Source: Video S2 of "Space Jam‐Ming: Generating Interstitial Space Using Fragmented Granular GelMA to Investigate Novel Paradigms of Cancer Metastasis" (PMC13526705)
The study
The authors jam fragments of gelatin methacryloyl (GelMA) hydrogel into a scaffold with micrometre-scale spaces between fragments, and film how human cells grow and move there. They also test the adherent-to-suspension transition (AST), a switch in cell phenotype driven by a few transcription factors.

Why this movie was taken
It belongs to the live imaging of HEK293A-4AST TetR cells, in which doxycycline turns on four AST factors (IKZF1, BTG2, NFE2, IRF8). Single cells were embedded and cultured for 5 days to form spheroids, given doxycycline for 48 h, then washed and returned to normal medium for 48 h. The text cites this movie for the period after doxycycline removal; whether it also includes earlier time is not stated. Single greyscale panel, apparently oblique brightfield, with no fluorescent marker visible. Scaffold stiffness (soft about 2.9 kPa or stiff about 13.3 kPa), frame interval and scale are not given for this movie.

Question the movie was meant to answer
What do the spheroid and any cells around it do once doxycycline is taken away?

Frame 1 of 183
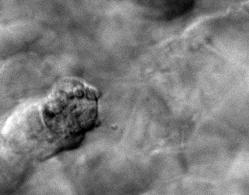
HEK293A cells, an adherent line derived from human embryonic kidney, have grown as a compact clump in the spaces between jammed GelMA fragments. Gelatin keeps the integrin-binding and protease-sensitive sites of collagen, so cells can grip the fragments, while the gaps give them room to grow and move without first digesting a path. Cell-cell adhesion, probably cadherin-based, and cortical tension normally hold such a clump together. Doxycycline frees the TetR-repressed promoters to express IKZF1, BTG2, NFE2 and IRF8, which in other work lower integrin and matrix adhesion programmes and let cells round up and detach. The experiment asks whether cells regain attachment, spread or regrow once the drug is washed out and the factors decay.

At the start the spheroid is cohesive: its granular mass has a sharp border, and a flat face suggests that it is pressed against a fragment, though the gel itself is nearly invisible. Small round bodies line one margin; they could be loosely held rounded cells, blebs or dying-cell remnants, and without a scale I cannot choose. The smoother, paler lobe beside them may be more spheroid or a gel fragment. No spread or migrating cell is clearly visible nearby, only a speck that is probably debris.

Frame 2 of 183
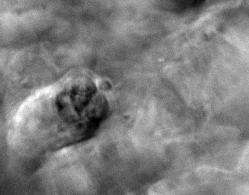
The spheroid stays cohesive and in place, but how far its cells rearrange in this one step is uncertain. The whole scene, gel texture and nearby speck included, has shifted together, so the clump's apparent displacement is stage or gel drift, not migration. The focal plane has probably changed as well, because the granular end loses much of its fine grain at the same moment, as if the specimen were settling at the start of a recording. Larger rounded domains separated by paler clefts now replace the grain and the row of small round bodies. Cells may have shuffled or rounded up under cortical actomyosin tension, but a different optical slice through the same cells could look much like this.

The flat face has become convex and the stepped lower margin smoother, which weakens my earlier suggestion that a fragment was pressing it flat, although refocusing may contribute. One round body now stands out beyond the contour. It could be a loosely attached cell, a large bleb or a dying-cell remnant; nothing has clearly detached. No cell is seen spreading onto the gel.

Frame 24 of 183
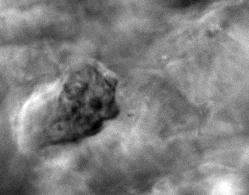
The spheroid's cells keep changing places without leaving it, so the clump behaves like a cohesive fluid, its cells probably sliding past one another as they remodel cadherin contacts and contract their actomyosin cortex. The rounded domains and clefts at the granular end reshuffle repeatedly, and the outline follows: a blunt corner pushes out, softens, then returns and persists beside a notch. Frame 2's smooth, convex margin was therefore one passing shape.

The margin has advanced around the protruding round body, which is now almost flush with the contour. It looks more like a retained cell or bleb than one being shed, though a dying-cell remnant is still possible.

Dark, granular texture now reaches farther along the lower side of the smooth lobe, and fine detail inside the lobe keeps changing while the gel nearby stays still. The lobe is therefore at least partly cellular, with cells probably moving within or over it, although focus could add to the contrast. The blunt corner might be an early protrusion, yet no cell has spread onto the gel or detached.

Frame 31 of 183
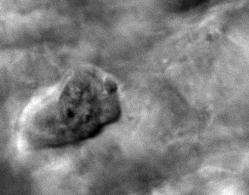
The spheroid continues to remodel as one cohesive body, and its cells now sort into more distinct domains. The granular part becomes an oval core with a sharp curved edge, while the margin between the blunt corner and the round body fills out into a smoother, paler face. One or more cells probably bulge there under cortical tension, as the surface stays smooth with no thin protrusion gripping the gel. This weakens my suggestion that the corner was an early protrusion.

The round body bulges and flattens repeatedly but stays at the margin, further evidence of retention. A compact dark spot appears early at the core's edge and persists; it could be a vacuole, a condensed dying cell or a rounded cell.

Late in the interval, darker texture extends into the smooth lobe and the core's edge against it blurs. The lobe is therefore more likely spheroid than gel, its cells perhaps mixing with the core, though focus may add to the contrast. No cell detaches or spreads.

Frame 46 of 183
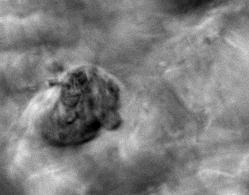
The spheroid is contracting into a rounder body while its edge becomes more irregular. The cellular part of the smooth lobe draws in steadily from its far end and takes on the core's granular texture. The pale rim beyond it stays where it was, so that rim is probably the gel wall of a pocket the cells had filled. Cortical actomyosin tension and cell-cell adhesion probably pull the cells in. A pale cleft opens briefly near the core's lower edge, then the texture there reorganises, so contacts may be loosening locally and re-forming.

The blunt corner narrows at its base and rounds into an almost complete sphere, sinks back into an angular corner, then rounds up again before its base broadens. It never detaches, so budding at this site is reversible. A rounding cell or large bleb fits better than adhesive spreading.

Between the last two time points, small dark bodies appear outside the opposite upper margin: one stalk-like and touching the spheroid, the other apparently separate. They could be protruding or shed cells, or dying-cell fragments. A blurred dark body had already appeared and faded farther out on that side, so arrival from another focal plane is also possible. The compact dark spot has vanished, so it was transient. Matrix spreading is not evident.

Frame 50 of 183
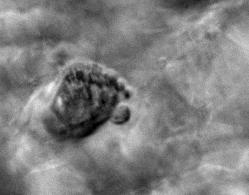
The spheroid is loosening its hold on a cell at its margin. The bud from the former blunt corner rounds up once more, step by step, its base narrowing until it is almost a complete sphere with only a small contact left. A cell rounding under cortical tension as its cell-cell contacts shrink would look like this; a large bleb or dying-cell body remains possible. AST factors are not an obvious direct cause, because in other work they suppressed cell-matrix adhesion but left cell-cell contacts intact [PMC10061822], and nothing here reports their level.

Just above the bud, smaller dark, rounded bodies push out from the margin into a short chain, and similar bodies line the upper edge. They could be small blebs, fragments of dying cells or rounding cells. Meanwhile the main mass rearranges into a sharply bounded core with a darker crescent of cells below. A pale slit opens along the core's side late in the interval and persists, perhaps a gap between cells.

On the opposite side, the stalk-like body is lost from view early, while the separate one stays outside without spreading. Loosening at the margin, with no visible spreading on the gel, is the trend here.

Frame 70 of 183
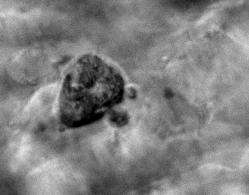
The spheroid has probably shed its first small body into the surrounding space. From the chain of bodies on its margin, one stays as a sphere beside the spheroid, while another appears farther out, moves away rapidly, then slows and stops without spreading. It could be a small amoeboid cell or a dying-cell fragment carried by fluid; its size and lack of visible protrusions leave both open. The larger bud rounds up, then becomes coarser and less regular, but stays close.

The pale slit becomes a crescent around a dark, round body, so it is better read as that body's rim or a cavity than as a simple gap between cells. The pair crosses from one flank toward the bud before fading, as if a cell or vacuole were being carried by internal flow or spheroid rotation.

Cortical tension probably draws in the lower crescent of cells, leaving small dark remnants outside and a smoother, more compact mass. Loosening at the margin thus coexists with strong cohesion inside.

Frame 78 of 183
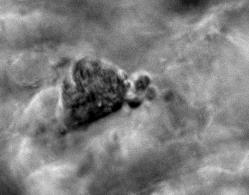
Cells or cell bodies at the spheroid's margin are coming loose while the main mass stays cohesive. The large bud first becomes a sharply outlined oval, then a nearly free sphere with dark material inside, as expected of a cell rounding under cortical tension. The margin then bulges out where the smaller sphere sat and presses against the bud. By the next time point the bulge has become a short chain of round bodies while the bud still lies whole below it. Most of the new bodies therefore probably came out of the margin, the smaller sphere among them, rather than from break-up of the bud. The bud itself then shrinks abruptly to a small dark body and joins them in an unequal cluster. Cells squeezed out of the spheroid would fit the chain; large blebs or apoptotic fragments remain possible, and the bud's shrinkage hints at death, though it could also have moved partly out of focus.

Meanwhile the spheroid becomes lower and wider. Its lower face straightens and one corner tapers toward the remnant outside it, perhaps because tension acts on an anchored point or a gel surface confines it. Late on, a cleft sets off a rounded upper dome, so contacts may be loosening there. The distant body stays put and unspread; active migration is still unproven.

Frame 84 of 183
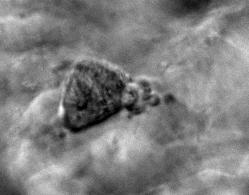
The spheroid re-seals itself while the group of bodies at its tip stays crowded against it. The cleft that set off the upper dome closes within the first few time points, leaving one smooth, rounded-triangular mass. The loosening I suggested there was therefore brief and reversible, with cell-cell adhesion and cortical tension probably drawing the surface closed. The tapered corner also rounds up and parts from the remnant outside it, which argues against anchorage there. The lower face stays straight, so confinement by an unseen gel surface now seems likelier.

At the tip, the larger bodies give way to more numerous, smaller ones, favouring blebbing or apoptotic fragmentation over simple cell release. Late on, the spheroid's margin narrows toward them. At the last time point a paler round body with a granular interior sits between the two. It may be a cell being extruded, a large bleb or regrouped fragments. The distant body remains rounded and in place, with no spreading onto the gel.

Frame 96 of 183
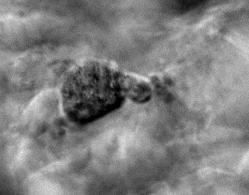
The bodies at the spheroid's tip are sorting into rounded cells or large blebs that stay close and small bodies that move away. Early on, the small bodies spread outward and gather around the distant body, which stays in place. Weak adhesion or a narrow gap between fragments could hold them there; drift or active crawling could have carried them.

Nearer the spheroid, a dark body emerges below the pale one and rounds up into a smooth sphere with internal structure, clear of the spheroid's edge. Late on, a similar sphere, probably the same one, lies between the spheroid and the outer group, while the pale body is no longer distinct. A bright upper edge now spans this gap; it could be a stretched cell margin or a gel surface. These larger spheres look more like whole cells than my fragmentation reading allowed, although the small bodies may still be apoptotic or blebbed material.

The spheroid rounds from a triangle into a barrel but keeps its straight lower face, consistent with cortical tension against a confining surface. No cell spreads on the gel.

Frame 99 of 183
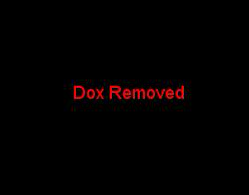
The experiment now switches conditions: the image goes black and a title card reading "Dox Removed" appears, so no cell behaviour can be read here. All the footage so far therefore comes before washout, most likely with doxycycline present and the four factors being induced, although the card does not say when the drug was added. In HEK293A cultures, the same four factors suppress integrin and matrix genes by blocking YAP-TEAD but leave cell-cell contacts intact, so the released cells grow as clusters [PMC10061822]. The spheroid's lasting cohesion fits that picture. Its lack of spreading is weaker evidence, because none was visible at the start either. The loosening at one end is not explained by lost matrix adhesion alone: crowding, blebbing or cell death could add to it, and there is no uninduced control in view.

Once doxycycline is washed out, TetR should rebind its operators and silence the four genes. Existing mRNA and protein must still decay, and integrins be rebuilt, so recovery would probably lag. In flat culture, detachment reversed after withdrawal [PMC10061822]. Living rounded cells might then re-adhere, spread or rejoin the spheroid, while dead fragments could not.

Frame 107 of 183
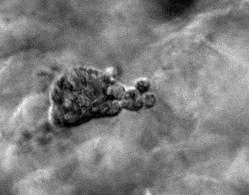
After doxycycline removal, the cells at the spheroid's tip are still rounded but lie crowded together, as expected if the AST factors, or their effects on adhesion, outlast the drug. The footage resumes with a wedge-shaped spheroid that tapers into a short chain of smooth spheres, most touching a neighbour and two at the far end more sharply set apart. Their similar sizes and granular interiors fit whole cells better than apoptotic fragments, though viability is not shown. Their narrow array suggests that a gap between GelMA fragments channels them, or that surviving cell-cell contacts hold them.

The main mass stays compact, with domed, cell-like units at its narrow end that could be leaving or rejoining it. It is the same spheroid as before the card: the gel texture, the pale pocket rim and the trail of small dark bodies left in the pocket all return, merely shifted as a block. The card still hides how much time passed. The view is also crisper than before, as in the movie's very first frame, so part of the new detail is focus. I therefore cannot credit this arrangement to washout. No cell spreads on the gel, so re-adhesion is not evident.

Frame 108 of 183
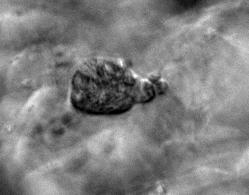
The spheroid looks rounder and more compact, but this step probably combines real contraction with a change of focus. The gel texture and the blurred dark bodies off the opposite end shift together, so most of the displacement is stage or gel drift. Fine cell detail softens at the same moment, just as it did after the movie's first frame, which suggests the specimen is settling at the start of a new recording. Relative to the gel, the spheroid's blunt end has still drawn in, as cortical tension and cell-cell adhesion would produce. The smoother, rounded lower face is less certain.

At the tip, a broad rounded lobe joined to the spheroid by a neck takes the place of the inner spheres, with small round bodies crowded beyond it. Cells may be regrouping or rejoining the mass, but the same cells seen in another optical slice could also look like a lobe, so this is not yet evidence of recovering cohesion. No cell spreads on the gel, so recovered matrix adhesion is not visible.

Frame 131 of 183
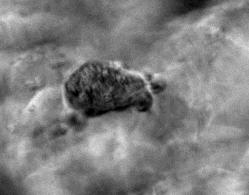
The spheroid takes the lobe at its tip back into its main mass, so cell-cell cohesion clearly persists after doxycycline removal. The lobe's neck broadens, narrows again until the lobe is a nearly complete sphere, then vanishes within the first third of the interval, leaving a wedge with a continuous lower edge. Cadherin contacts could be widening while cortical tension smooths the join. A bud at this end also rounded up and sank back before washout, so falling AST factor levels need not be the cause.

The join does not stay settled. A smooth, paler lobe bulges from the same end late on, darker granular texture fills it as the body elongates, and a rounded knob stands out at its lower corner by the end, probably as cells rearrange within it. The few small bodies beyond the tip stay outside a sharp border and do not merge, so they may be weakly adhesive or dead.

At the opposite lower corner, a dark body comes into close contact and then sits slightly farther out. It may be a remnant or neighbour touching briefly, or a cell rounding out. The lower face flattens, perhaps against a fragment, but no cell spreads along the gel.

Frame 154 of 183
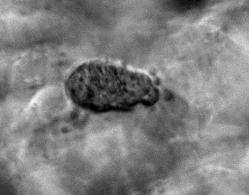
The spheroid keeps its cohesion after washout but does not simply round up: it draws out into a tapered oval with one persistently mobile end. The blunt lower corner there smooths into the outline, then re-emerges as a small knob that juts out on a narrow base before broadening again, never detaching. A smooth, pale patch beside it fills with granular texture, as in the previous interval. Cells are probably still exchanging places under cortical tension, or blebbing; the earlier rejoining was therefore not a settled, sealed state.

Just beyond, one dark body leaves the cluster at the tip fairly abruptly, then stops near a curved edge that may be a gel fragment. It stays rounded, so it could be a weakly adhesive cell or a drifting remnant. Smaller bodies remain crowded outside the margin.

At the opposite end, the dark bodies hold position as the spheroid's corner rounds away, favouring a neighbour over a cell being released. There is no matrix spreading or clear regrowth.

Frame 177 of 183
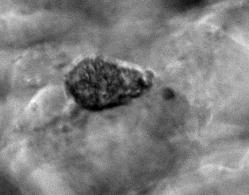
The spheroid repeatedly almost releases a cell from its mobile end and draws it back. The knob there rounds into a narrow-necked sphere, broadens into a lobe, flattens into a taper and rounds up again several times, with none lying free outside afterwards. The last sphere sits beside a pale cleft, and by the next time point the end is a bumpy taper. A rounded cell, or a large bleb, is probably pulled in each time as cell-cell contacts widen and cortical tension shortens the body, although it could slip behind the mass.

The retention alone is not a sign of recovery. Before washout, a bud at this end also became almost spherical and sank back, and only a later one was lost into a cluster of bodies. Repeated cycling shows a contractile, cohesive edge, but not whether AST factors have fallen. Small bodies still cluster at the upper tip, ending as one pale, round body against the margin, so loosening or blebbing continues. The dark body by the curved edge stays rounded and in place, while the spheroid shows no spreading or clear regrowth.

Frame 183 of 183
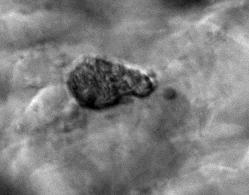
The spheroid pushes out another rounded lobe from its mobile end, continuing the cycle of budding and retraction. The bumpy taper first fills into a smooth, sharply edged dome, flattens briefly, then bulges again. By the last time point a notch in the lower margin sets it off as a broad-necked bud. A cell, or several, probably rounds up under cortical tension while its contacts with neighbours shrink and widen; a large bleb could look similar. Because such budding also occurred before washout, it cannot by itself mark either recovery or continued transition.

The pale round body at the upper tip gives way to small, changing bodies that remain close, consistent with blebbing or fragments. The dark body by the curved edge stays rounded and unspread.

The footage thus ends with a living-looking, mechanically active spheroid that holds together after doxycycline removal. Its projected area is about the same as at the start of this second recording, and there is no visible matrix spreading or outgrowth. Reversal of the AST cannot be judged without a reporter or an uninduced control.

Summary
HEK293A cells hold together through cell-cell contacts and cortical tension in the gaps of a GelMA scaffold. Doxycycline induces four AST factors, which in other work suppress cell-matrix adhesion but spare cell-cell contacts [PMC10061822]. No time scale is given, so I cite frames. If the 96 frames before the title card span the 48 h of doxycycline, they are about 30 min apart, but that is a guess.

In frames 1-46 the spheroid reshaped as one cohesive, fluid-like body, and a bud rounded up and sank back (38-42). Between about frames 30 and 75 its cells withdrew from one end of their pocket, leaving a still, pale rim, probably gel, and a few dark remnants. In frames 46-96 a bud nearly detached, more round bodies emerged from the margin beside it (75-76), and a few moved away. The "Dox Removed" card (99-106) puts all of this before washout.

Afterwards, loosened spheres still lay at the tip (107). A lobe merged with the spheroid by frame 115, then the same end repeatedly extended and retracted rounded buds (to 183). One dark body moved off and stayed rounded. No cell visibly spread on the gel. Each recording opens with a jump in position and focus (1-2, 107-108), so those steps are weak evidence of cell movement.

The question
The movie answers this partly. After removal, the spheroid stays compact, keeps changing shape and draws a lobe (107-115) and later buds (to 177) back into itself, but a new bud forms by frame 183. Nearby bodies remain rounded, whether as small clusters at the tip or as the isolated one by the curved edge. I saw no spreading or sustained outgrowth, and the spheroid's projected area is about the same at the end as at frame 108. Cohesion therefore persists. It need not have recovered, since a bud was also reabsorbed before washout and AST is not expected to abolish cell-cell contacts. The expected sign of reversal, restored matrix adhesion, is not visible, although detachment reverses in flat culture [PMC10061822]. Without an AST reporter, viability marker, uninduced control or time scale, reversal cannot be judged.

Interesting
1. Budding and reabsorption recur at one end both before washout (38-43) and after it (107-115, 131-183). Local low adhesion, high cortical tension or a nearby opening could set this site. I am fairly sure of the recurrence, but not that the buds are whole cells. Nuclear and membrane labels, with myosin inhibition, would test this.

2. The spheroid shifts relative to the gel, toward its budding end, as its other end leaves the pocket (compare frames 46, 84 and 183). Its projected area falls by nearly a fifth between frames 40-46 and 91-96. It could be retracting after losing matrix grip, moving collectively, or being squeezed. I am fairly sure of the shift, less so of the cause. Beads fixed in labelled fragments, with integrin or myosin blocked, would separate these.

3. Released bodies travel abruptly, then stop without spreading (58-65, 137-139). They could be amoeboid cells, or fragments carried by fluid and trapped. I cannot tell which. A caspase or viability dye, a nuclear label and tracer beads would show whether they live and move actively.

